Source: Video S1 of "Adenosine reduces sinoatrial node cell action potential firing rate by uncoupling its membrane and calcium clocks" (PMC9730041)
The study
The authors isolate single sinoatrial node cells (SANC) from rabbit hearts and record calcium and membrane potential before, during and after superfusion with adenosine (ado), at about 35 °C.

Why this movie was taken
It shows one SANC with simultaneous calcium and voltage recording. The grey images are Fluo-4 fluorescence (brighter when cytosolic calcium rises), 63x oil lens, camera at 100 frames per second. The left half appears to be baseline and the right half the same cell with ado; the halves are not individually labelled, and the dose is not stated for this movie (10 µM is the usual protocol). Beside each image, the upper graph plots global calcium (F/F0; blue left, black right) and membrane potential (dark left, red right); the lower graph plots calcium and the summed local calcium release (LCR) ensemble signal (light blue left, orange right). Graph axes span about 5.5-6 s. No running clock or scale bar; playback speed is uncertain.

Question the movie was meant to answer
How do the calcium signal and membrane potential of a single SANC compare without and with adenosine?

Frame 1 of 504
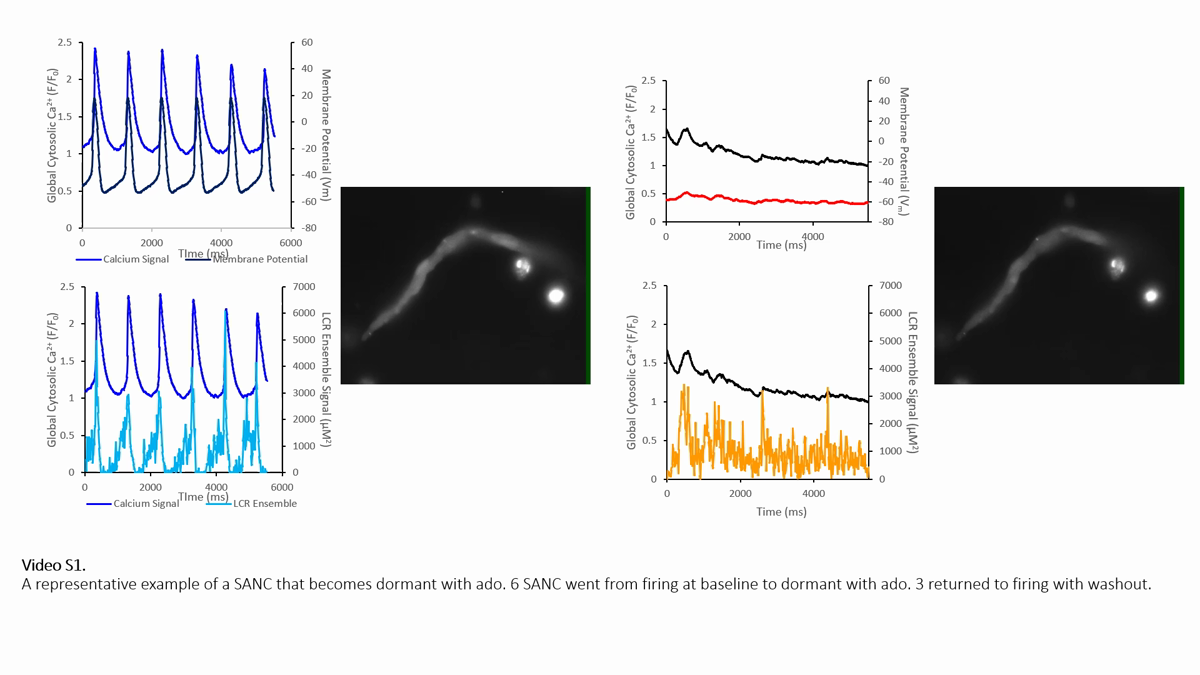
The cell is a single pacemaker cell from a rabbit sinoatrial node, long, thin and bent. In such cells, ryanodine receptors on the sarcoplasmic reticulum leak local calcium releases (LCRs) late in diastole. Sodium-calcium exchange turns that calcium into inward current, which, with the funny current and calcium channels, carries the membrane to threshold. The action potential then triggers a whole-cell calcium transient, and SERCA refills the store. Adenosine should oppose this through A1 receptors and Gi, by opening GIRK potassium channels [PMC4780064] and lowering cAMP-PKA signalling; the movie tests the outcome, not these steps.

The full traces already show both states. At baseline the cell fires six times in about 5.5 s, slow for rabbit. Each cycle climbs from about -53 mV, takes off near -40 mV and peaks near +18 mV, with a transient reaching F/F0 2.1-2.4. The LCR signal builds before each upstroke, though its peaks may include the transient itself. With adenosine the cell is dormant, as the caption says: voltage humps to about -50 mV near 0.55 s and more weakly near 1.4 s, then settles near -60 mV after about 2 s, and calcium drifts down without transients. LCRs persist but are scattered, so release has probably lost its synchrony rather than stopped.

In this first frame Fluo-4 is dim along the cell in both images, consistent with no whole-cell transient. With adenosine a small patch on the long arm is slightly brighter, possibly a local release under way.

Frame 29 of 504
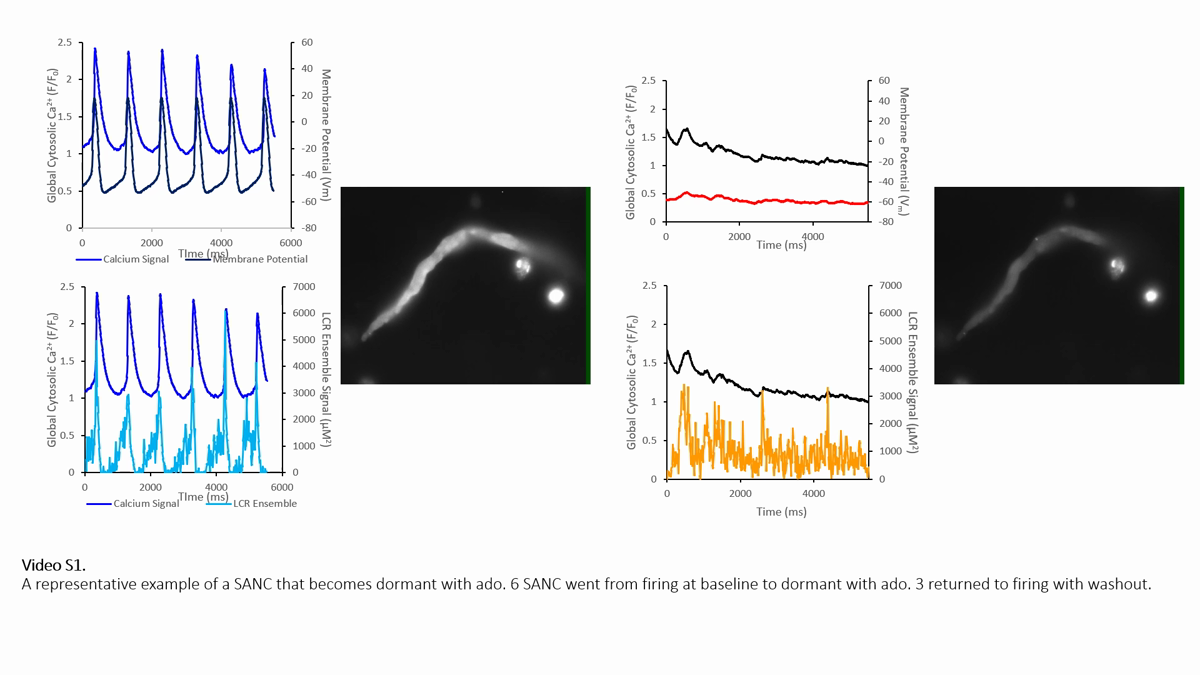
The baseline cell has just fired, and local releases visibly lead into the beat. From about frame 11, small patches of Fluo-4 brighten near the bend. By frame 25 another grows on the long arm, and by frames 26-27 patches merge along much of the cell. These look like LCRs recruiting one another late in diastole, while whole-cell calcium creeps up before the main rise. The neighbouring round bodies hold steady, so this is not a change in illumination.

The action potential then evidently sets off a whole-cell transient, mostly between frames 27 and 30. With the 5.5 s trace spread over the movie, each frame is about 11 ms, so the jump takes roughly 30 ms and falls near 0.3 s, close to the first upstroke. All parts of the cell, including the faint stretch beyond the bend, reach half-brightness within one frame of each other. A calcium wave, typically around 100 µm/s in heart cells, would cover only about a micrometre in that time, so L-type calcium entry triggering ryanodine receptors throughout the cell fits better.

With adenosine the cell fires no transient but is not silent. A release on the long arm peaks near frame 6 and fades within about 10 frames, with a smaller one at the bend near frame 9. They stay local, so they do not recruit the rest of the cell.

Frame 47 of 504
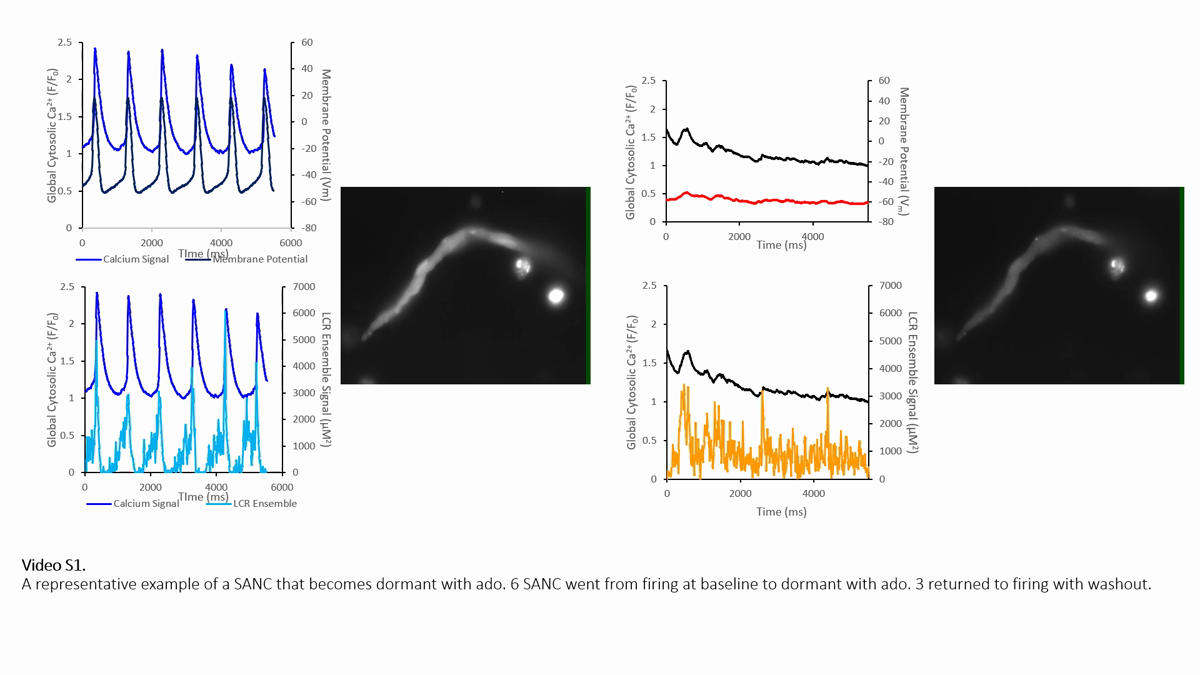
The baseline cell passes the peak of its calcium transient and starts clearing calcium. Fluo-4 rises further to a maximum near frame 31, then dims along the whole visible length through frame 47, still above its starting level. At 11 ms per frame the peak comes at roughly 0.34 s, matching the first peak in the trace, and half the rise is gone about 150 ms later. The rise is quick and the fall slow because release channels open nearly together, whereas pumps and exchangers remove calcium gradually; Fluo-4 buffering may also slow the decline.

SERCA probably returns most of this calcium to the store, while sodium-calcium exchange extrudes some. The LCR trace falls almost to zero after each transient, consistent with a depleted store and ryanodine receptors still recovering, so the next diastolic releases must wait.

With adenosine, the cell shows no transient and only faint local flickers. Its calcium trace climbs by about a fifth between roughly 0.3 and 0.55 s, yet the image changes by only one or two percent over the same span. Adenosine image and trace therefore do not seem to share the same clock, and I will not pair them moment by moment.

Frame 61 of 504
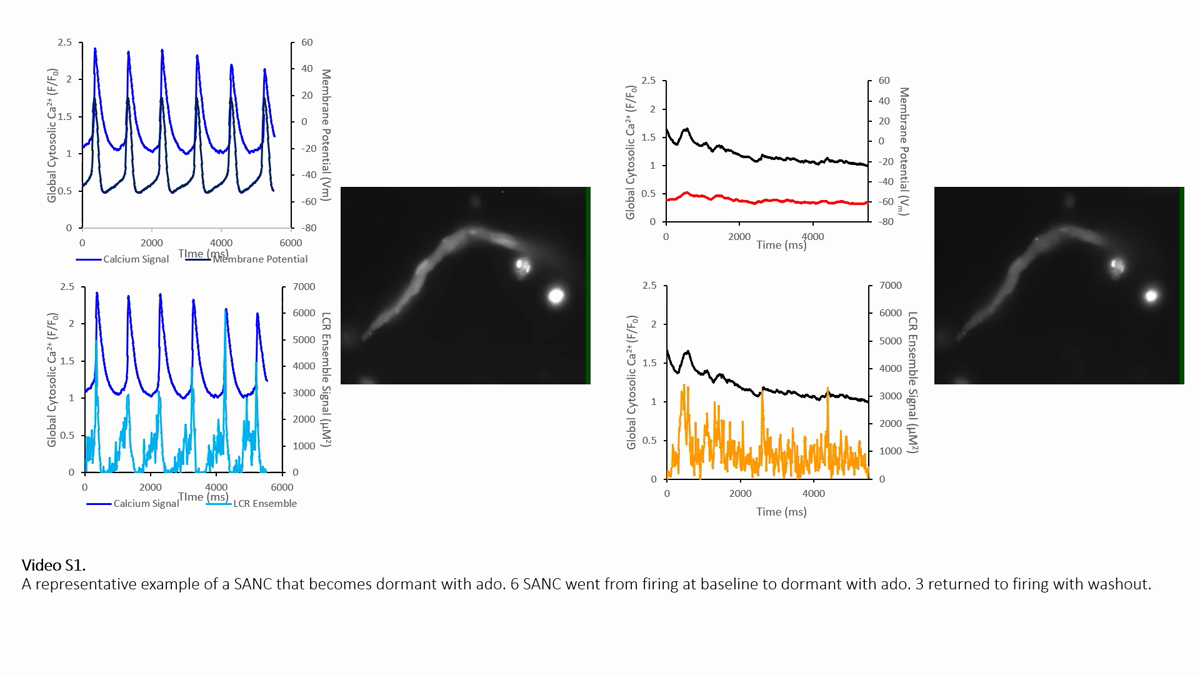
The baseline cell is still clearing calcium and is probably passing from the end of its action potential into early diastole. Fluo-4 dims gradually along the whole visible length, with no bright patch left behind or moving along it. The cell keeps its outline and the neighbouring bodies stay bright, so movement or defocus is an unlikely cause. Such even decay suits SERCA pumps spread throughout the cell, working alongside sodium-calcium exchange.

At 11 ms per frame this is about 0.5-0.67 s, when the voltage trace reaches its most negative level while calcium is still above its diastolic minimum. The exchanger probably carries some inward current as it removes this remaining calcium, helping to start the next depolarisation, but the funny current and decaying potassium current could contribute too. I see no new local releases, in keeping with the nearly silent LCR trace at this phase.

With adenosine, the cell makes two local releases on the long arm near frames 55-56, each gone within a few frames, about 50 ms if its frames are spaced like the baseline ones. Ryanodine receptors there clearly still open, but the calcium stays confined and no transient follows.

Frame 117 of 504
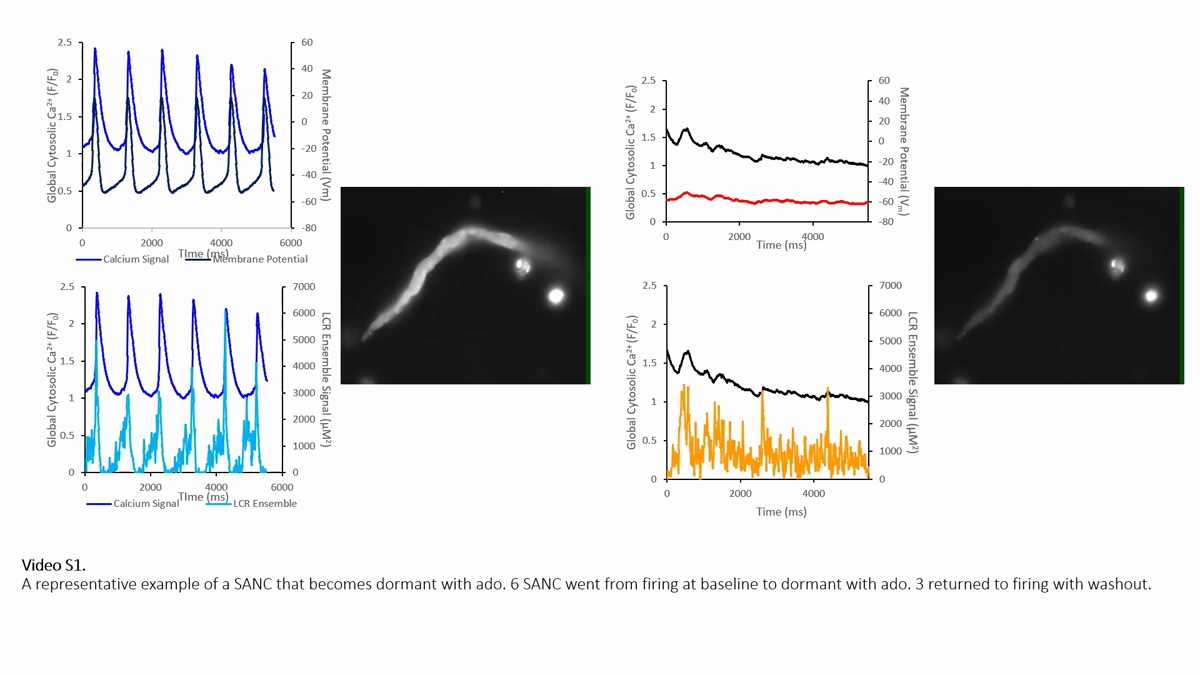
The baseline cell has completed a full pacemaker cycle and fired again, this time with its local releases visible. Fluo-4 fades to its diastolic low near frame 89. Small patches then appear around frames 98-102 on both sides of the bend and on the long arm, another on the upper long arm near frame 109, and a broad one at the bend by frame 113. Whole-cell calcium creeps upward as they accumulate, and then nearly the whole visible length brightens between frames 115 and 118.

Over this diastole the traces show voltage creeping up from about -53 mV and the LCR signal growing from near zero. The store has probably refilled and its ryanodine receptors recovered, so LCRs can add exchanger current to the funny and calcium currents. Because several sites release in the last 0.2 s, their currents can add up just as the membrane nears threshold. The images cannot show which came first, since depolarisation also recruits LCRs through calcium channels.

With adenosine, the cell makes only two small releases on the long arm near frames 89-92 and no transient. Its voltage trace never nears -40 mV, where the baseline cell takes off.

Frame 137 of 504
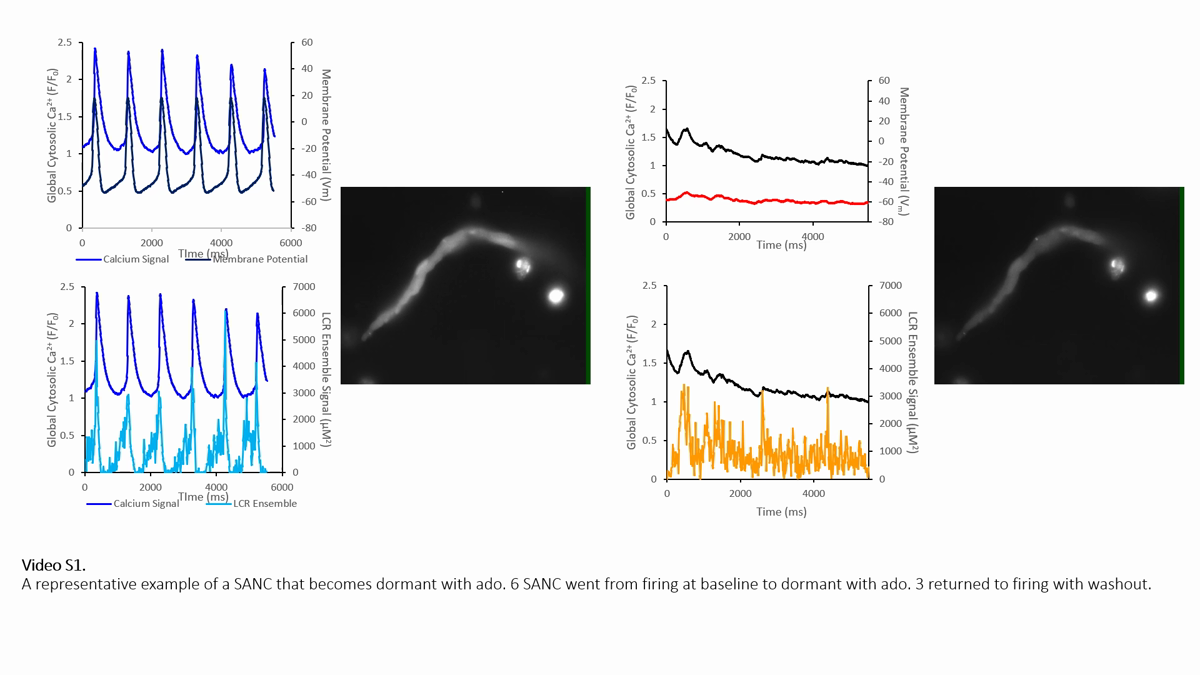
The baseline cell peaks in its second calcium transient and enters the same slow clearance as after the first beat. Fluo-4 is brightest near frame 119, then dims along the whole visible length through frame 137, with no patch lingering or spreading. The two image peaks lie 88 frames apart, and the trace peaks nearly 1 s apart, which supports roughly 11 ms per frame.

The first two peaks in the trace have nearly equal height, so about one second of diastole is probably enough to reload the store and let ryanodine receptors recover. For that to hold from beat to beat, calcium extruded by sodium-calcium exchange must roughly match what enters through calcium channels, while SERCA recycles the rest.

With adenosine, the cell makes a broad local release at the bend, peaking near frame 124, and another in the middle of the long arm near frame 131. The bend is also where the baseline cell released just before its second beat, so it is probably a favoured site that still works. Here it fires without the rest of the cell, and no transient follows.

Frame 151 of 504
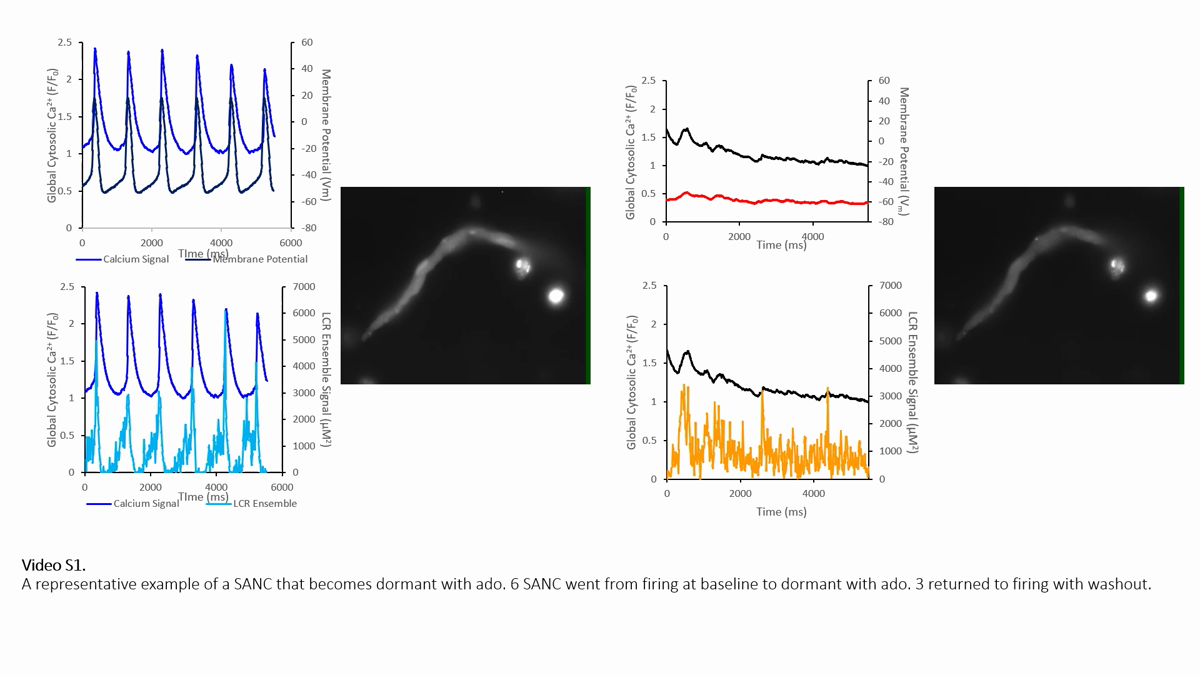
The baseline cell continues to clear calcium from its second beat and is probably reaching its most negative voltage as diastole begins. Fluo-4 dims gradually and evenly along the visible length through frame 151, roughly 0.35 s after the peak at 11 ms per frame. This repeats the decline seen at the same phase of the first beat, so removal looks consistent between these two cycles.

In the baseline trace, LCR activity is nearly silent at this phase, whereas with adenosine the LCR signal keeps fluctuating without comparable quiet periods. Each beat at baseline probably empties stores and makes ryanodine receptors refractory together, so they recover together and release in concert late in diastole. Without beats, individual sites may recover and release on their own schedules, giving exchanger current too dispersed to overcome potassium current, which GIRK opening would increase.

The adenosine image supports this: a release near frame 143 lights a spot between the bend and the mid-arm site that fired shortly before. The three sites go one at a time, some ten frames apart, instead of together, and no transient follows.

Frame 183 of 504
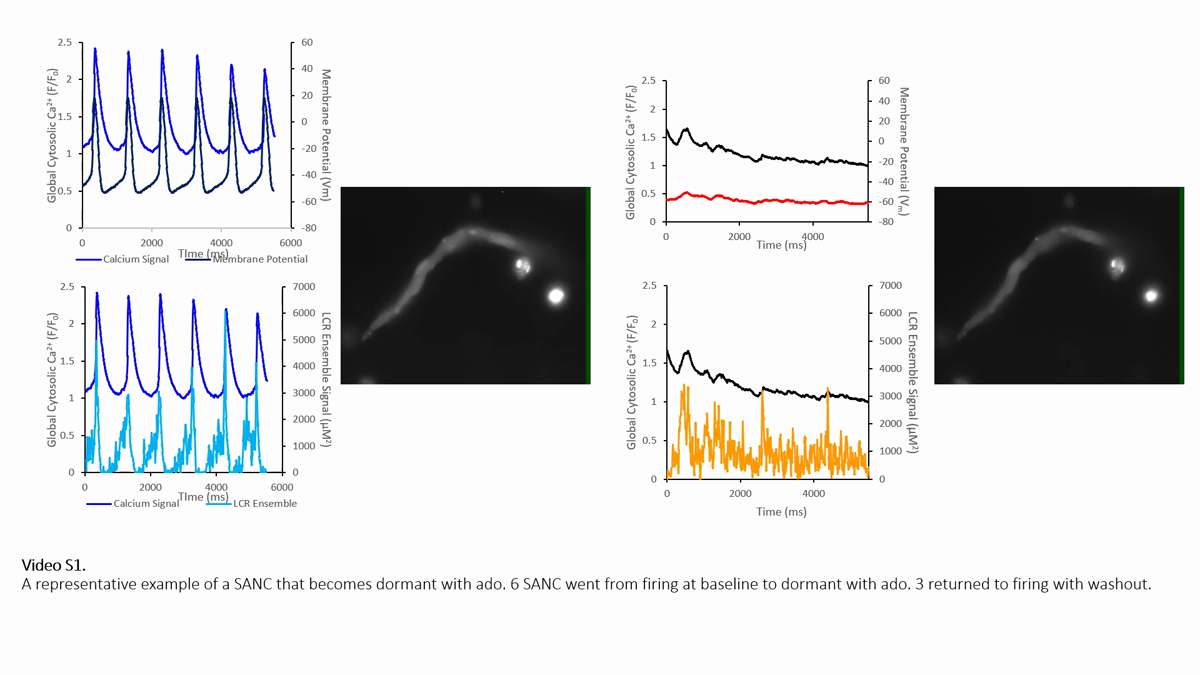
The baseline cell finishes clearing its second transient and settles into diastole, when its two pacemaking processes, calcium release and membrane current, prepare the next beat. Fluo-4 fades ever more slowly to a minimum near frame 182, without a new cell-wide rise. Slowing is expected as free calcium falls, because SERCA and sodium-calcium exchange then have less to move.

Frame 183 is about 0.7 s after the peak at 11 ms per frame. At this phase of the trace, calcium is near its minimum while voltage already creeps upward and LCR activity climbs. The image shows the first weak releases of this cycle: faint patches at the bend and on the long arm near frame 165, and one on the short arm near frame 180. Their small size and number fit stores that are only partly refilled.

In other rabbit SANC work, PKA signalling speeds SERCA refilling and brings LCRs earlier [PMC6189467], which shortens the cycle. Lower cAMP under adenosine would probably delay this step. The adenosine image shows isolated releases near frame 157, toward the tip of the long arm, and near frame 180, mid-arm, and no transient.

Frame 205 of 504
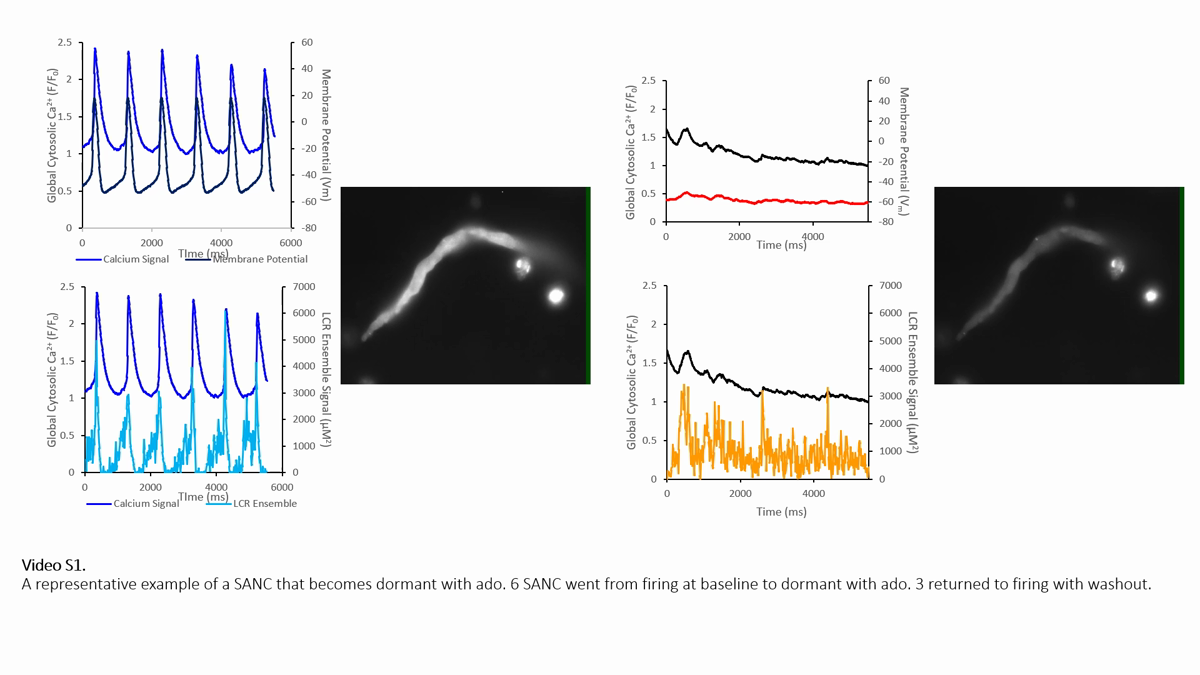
The baseline cell reaches threshold a third time and fires, and its local releases visibly gather beforehand. Patches brighten on the long arm and short arm near frames 189-190, more follow on the long arm at 196-200, and a strong one in its middle peaks near frame 202, when much of the cell is already rising. Fluo-4 then jumps from end to end between frames 203 and 206, about 30 ms at 11 ms per frame. The strong patch appears just before the jump, so it could have helped bring the membrane to threshold, although calcium entry during late depolarisation may equally have recruited it.

The glow at frame 205 is mottled, perhaps because release sites are unevenly distributed. The three rises are about 88 frames apart, so the rhythm is steady, near one beat per second. Such regularity fits coupled clocks: each action potential resets the calcium store and membrane channels together, and both recover on a similar schedule.

With adenosine, the cell makes two small releases on the long arm near frames 199-202 and no transient, so release at a few sites is not enough to bring the membrane to threshold.

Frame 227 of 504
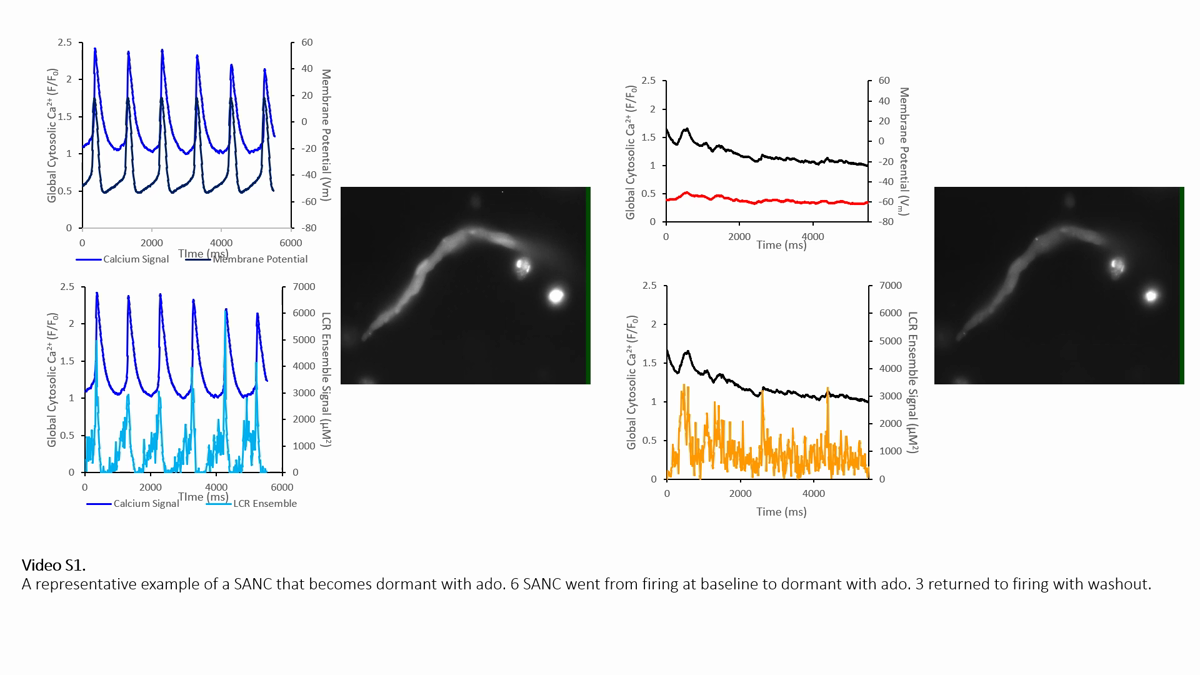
The baseline cell peaks in its third calcium transient and begins clearing it. Fluo-4 brightens slightly further to a maximum near frame 207, then fades along the whole visible length through frame 227, still above its diastolic low. At 11 ms per frame the peak falls at about 2.3 s, matching the third peak in the trace, which is nearly as tall as the first two. The store is therefore probably still reloading fully between beats.

The cell does not visibly shorten as calcium rises and falls. SANC are known to have few, poorly organised myofilaments, so their calcium cycling serves mainly to time the next beat. Attachment to the dish could also hide a weak contraction.

With adenosine, the cell still has no transient, but a sharp release on the upper long arm peaks near frame 210, raising Fluo-4 there by about 40% for a few frames. The baseline cell at this moment is in its silent, post-beat phase. Without a shared reset, the dormant cell's sites can fire at any time.

